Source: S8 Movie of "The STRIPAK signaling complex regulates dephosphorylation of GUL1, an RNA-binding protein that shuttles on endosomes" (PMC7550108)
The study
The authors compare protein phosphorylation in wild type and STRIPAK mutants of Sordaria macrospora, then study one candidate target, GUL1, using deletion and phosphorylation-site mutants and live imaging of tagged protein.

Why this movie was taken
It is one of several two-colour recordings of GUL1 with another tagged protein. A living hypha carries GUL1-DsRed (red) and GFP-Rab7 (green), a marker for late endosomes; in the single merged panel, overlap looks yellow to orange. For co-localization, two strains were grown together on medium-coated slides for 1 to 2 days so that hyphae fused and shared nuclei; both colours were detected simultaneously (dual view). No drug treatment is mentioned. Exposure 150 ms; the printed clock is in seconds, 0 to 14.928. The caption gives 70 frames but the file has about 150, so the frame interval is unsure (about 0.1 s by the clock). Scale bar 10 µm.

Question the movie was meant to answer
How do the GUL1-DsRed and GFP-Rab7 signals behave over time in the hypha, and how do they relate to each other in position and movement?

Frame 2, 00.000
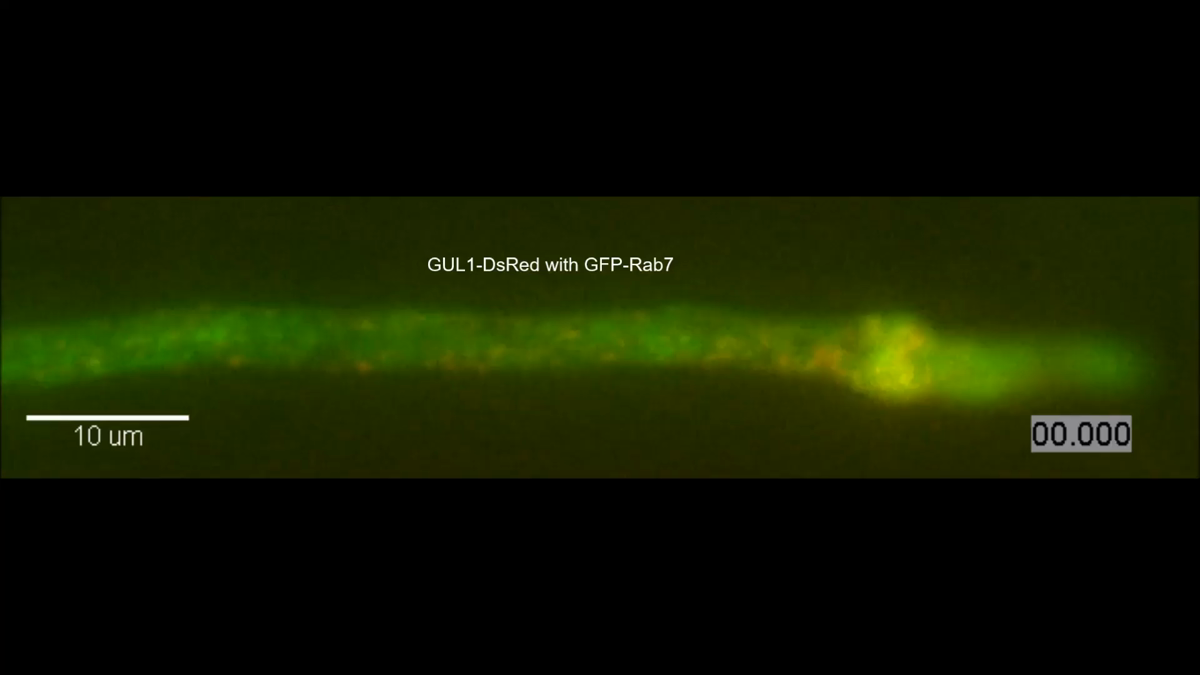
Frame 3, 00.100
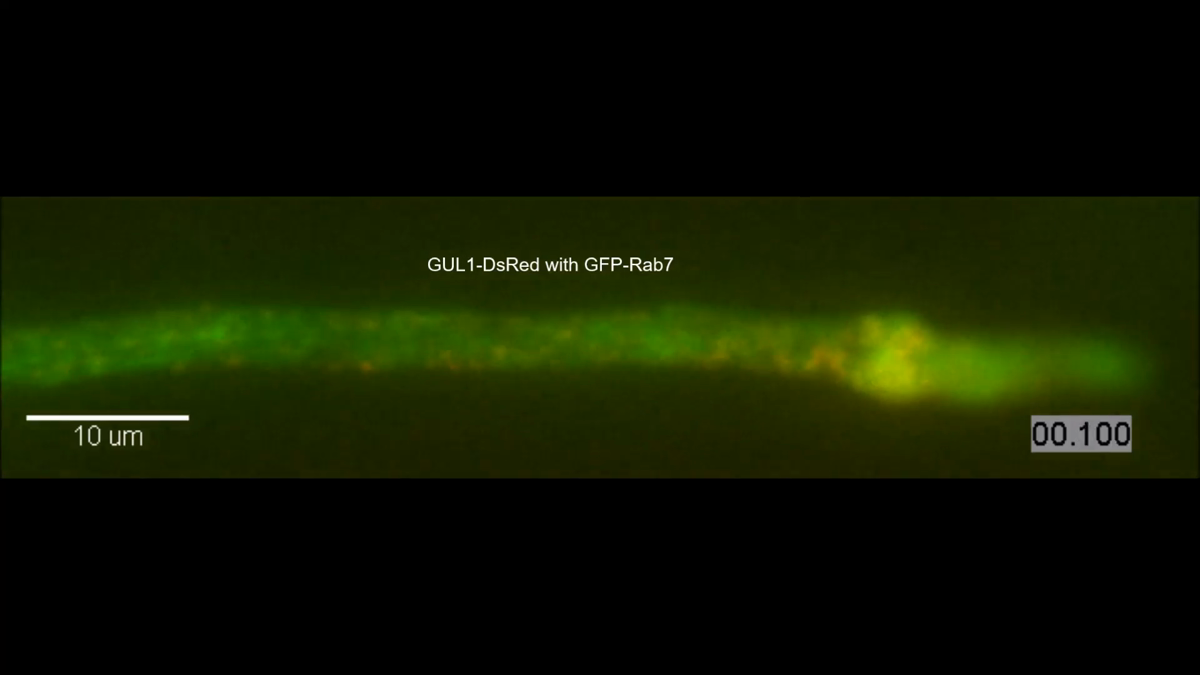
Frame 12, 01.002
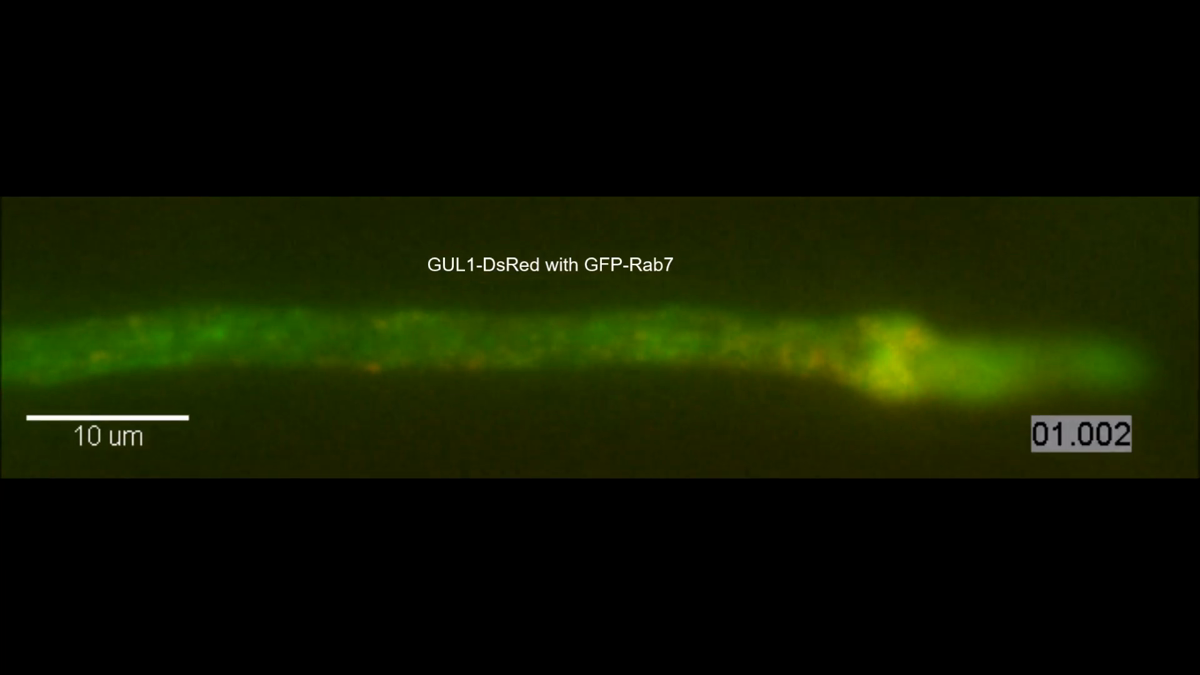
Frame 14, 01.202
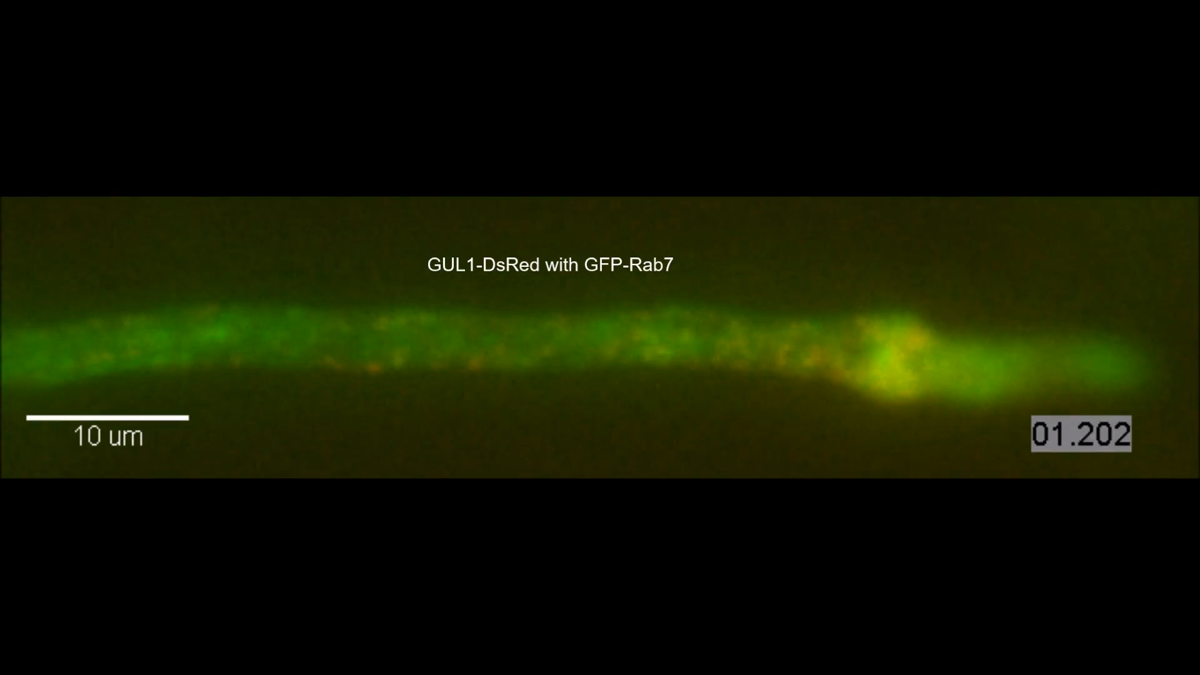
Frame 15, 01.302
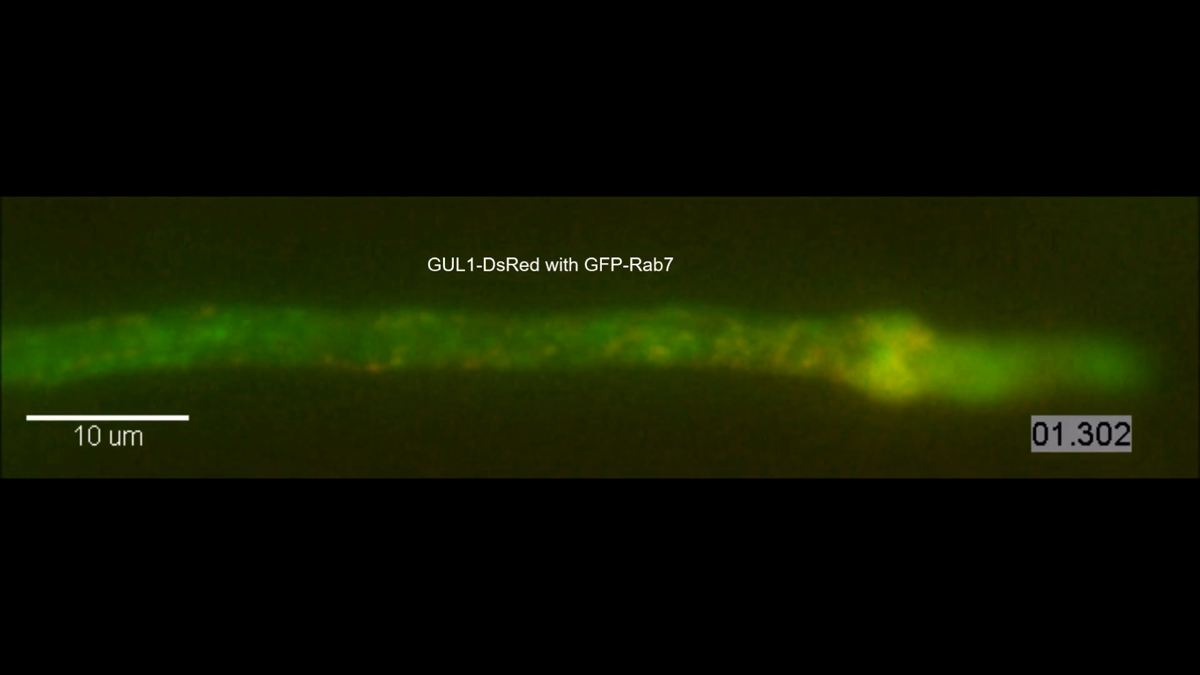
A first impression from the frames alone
The apparent Rab7 signal on moving GUL1 fades with DsRed, a kinetic sign of leakage rather than co-transport. Earlier measurements show a faint Rab7-channel copy on GUL1 runs, a nearly fixed fraction just under half of GUL1 brightness, that dims as GUL1 dims while Rab7 compartments do not. Merged overlap with joint movement would normally be read as co-transport. Different bleaching of the two labels therefore gives an internal test, and it weakens the apparent association. A small constant Rab7 share is still possible.

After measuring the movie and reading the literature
Green on moving GUL1 is probably red-label spillover
In one hypha, moving GUL1 particles seem to carry a faint late-endosome (Rab7) signal, but it stays near half the red brightness, appears in diffuse GUL1 too and fades as the red fades, so it probably comes mostly from the red label and not from Rab7 travelling along.

GUL1 is an RNA-binding protein that runs along hyphae. If it rides on late endosomes, Rab7 should travel with it. In this hypha the red runs have a faint green copy. Is that Rab7?

The decisive control, GUL1-DsRed alone in the same dual view, does not exist among the movies, so what follows is indirect and concerns one hypha.

The pixels confirm the first reader. Over 214 measured runs the copy is 0.47 of the red at the start and 0.55 at the end. Red falls 55% and green 48%, while 12 static Rab7 spots do not fall in the median. Were the copy GFP that bleaches like those spots, the ratio should have roughly doubled. Variation between runs does not exceed measured noise.

A test independent of tracking agrees: where diffuse red bleaches, green is lost at 0.35-0.47 per unit of red, best in the swelling and tip (r 0.95), poorer in the trunk (r 0.59). Of 128 fast green detections only 4 had red/green below 0.8, while 23 of 89 slower ones had almost no red. The channels are thus separable and green rarely runs fast without red.

Compression is not the source: a ghost-free version re-encoded gave at most 0.07. An acquired leak (DsRed tail or green immature form) or orange drawing of DsRed in the merge remain. Red flicker without green argues for the former, the similar ratio in S9 for the latter. The route is untested; either way the signal is not Rab7. About 80% likely.

Against me: the ratio is not truly fixed, since early and late intervals do not overlap and the all-run intercept is positive (0.32-0.71). A true Rab7 share of roughly a tenth to a fifth of the early copy is possible. In S6, with separate panels, the copy is smaller and variable, and 35 of 239 DsRed runs show almost none, so I do not extend the leak to other movies; gains differ. In published Fig 8A, apparently this hypha mirrored, most copies are not evident by eye in the Rab7 panel. S5 was inconclusive.

The paper is not misled: the S8 caption says the signals do not co-migrate and Fig 8B plots about 5% co-localisation. It does not discuss leakage in the passages read. S9 shows a similar ratio with Pab1, where true co-movement is expected; this does not refute that result. The finding is a technical artefact of a known type that supports the authors' own negative conclusion.

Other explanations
(1) True co-transport with constant GFP share. For: same position and speed, rising ratio, intercept. Against: static GFP hardly bleaches, so the ratio should have reached about 1.05; seen 0.55. As main source about 10%. As a minor part, 9-20% of the early copy by the all-run intercept, not excluded; noise in red and detection selection can also give an intercept. This assumes particle GFP bleaches like static GFP, which was not tested.
(2) Video compression. Tested: a ghost-free version re-encoded as H.264 4:2:0 at CRF 20, 28, 34 gave green/red 0 to 0.07. About 3%; the original encoder chain is unknown.
(3) Merge colouring (DsRed drawn orange). For: S8 and S9 ratios are similar; S7 green runs show red (1.11 vs 2.15) where S6 does not, despite poor registration. Against: global red jumps with green at its noise floor (4.51 vs 1.15, a check, could be codec flicker); no green copy in S6's DsRed panel (slope -0.04). Unsettled, but it also means 'not Rab7'.
(4) Focus loss. Against: static green is stable.

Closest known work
PMC7550108 (source; the only paper opened): already concludes that GUL1 and Rab7 mostly do not move together. What is left as new is only the measurement that the weak green copy in S8 behaves like leakage. Seen only as search abstracts, not opened: PMC5415202 (Rab7 shuttles more on endosomes in Ustilago when Did2 is lost), PMC9249222 and PMC4466420 (RNA-binding proteins on shuttling endosomes), PMC10512220 (Neurospora GUL-1). Two searches on bleed-through found no direct match. Bleed-through between labels is established knowledge.

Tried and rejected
Compression ghost: simulated, too small. S6 as leak control: GFP-panel copy of DsRed runs had slopes 0.12-0.54, r 0.16-0.38, many near zero; gains differ. S6 diffuse-loss test: signal rose rather than bleached, unusable. S7-to-S6 registration: peak correlation 0.43, not relied on; for what it is worth, red-only runs gave no green in S7 (-0.11), against a general leak. S5 (GFP-Rab7 alone): few fast diagonals by eye, but detections equalled the inverted control (258 vs 258), may have hit the detection cap, and its pixel scale differs, so no conclusion. S9 red does not fade, so no bleaching test. Late green detections correlate poorly with red (r 0.10-0.60), as expected if many are static-compartment jitter. Failed or empty scripts: checks.

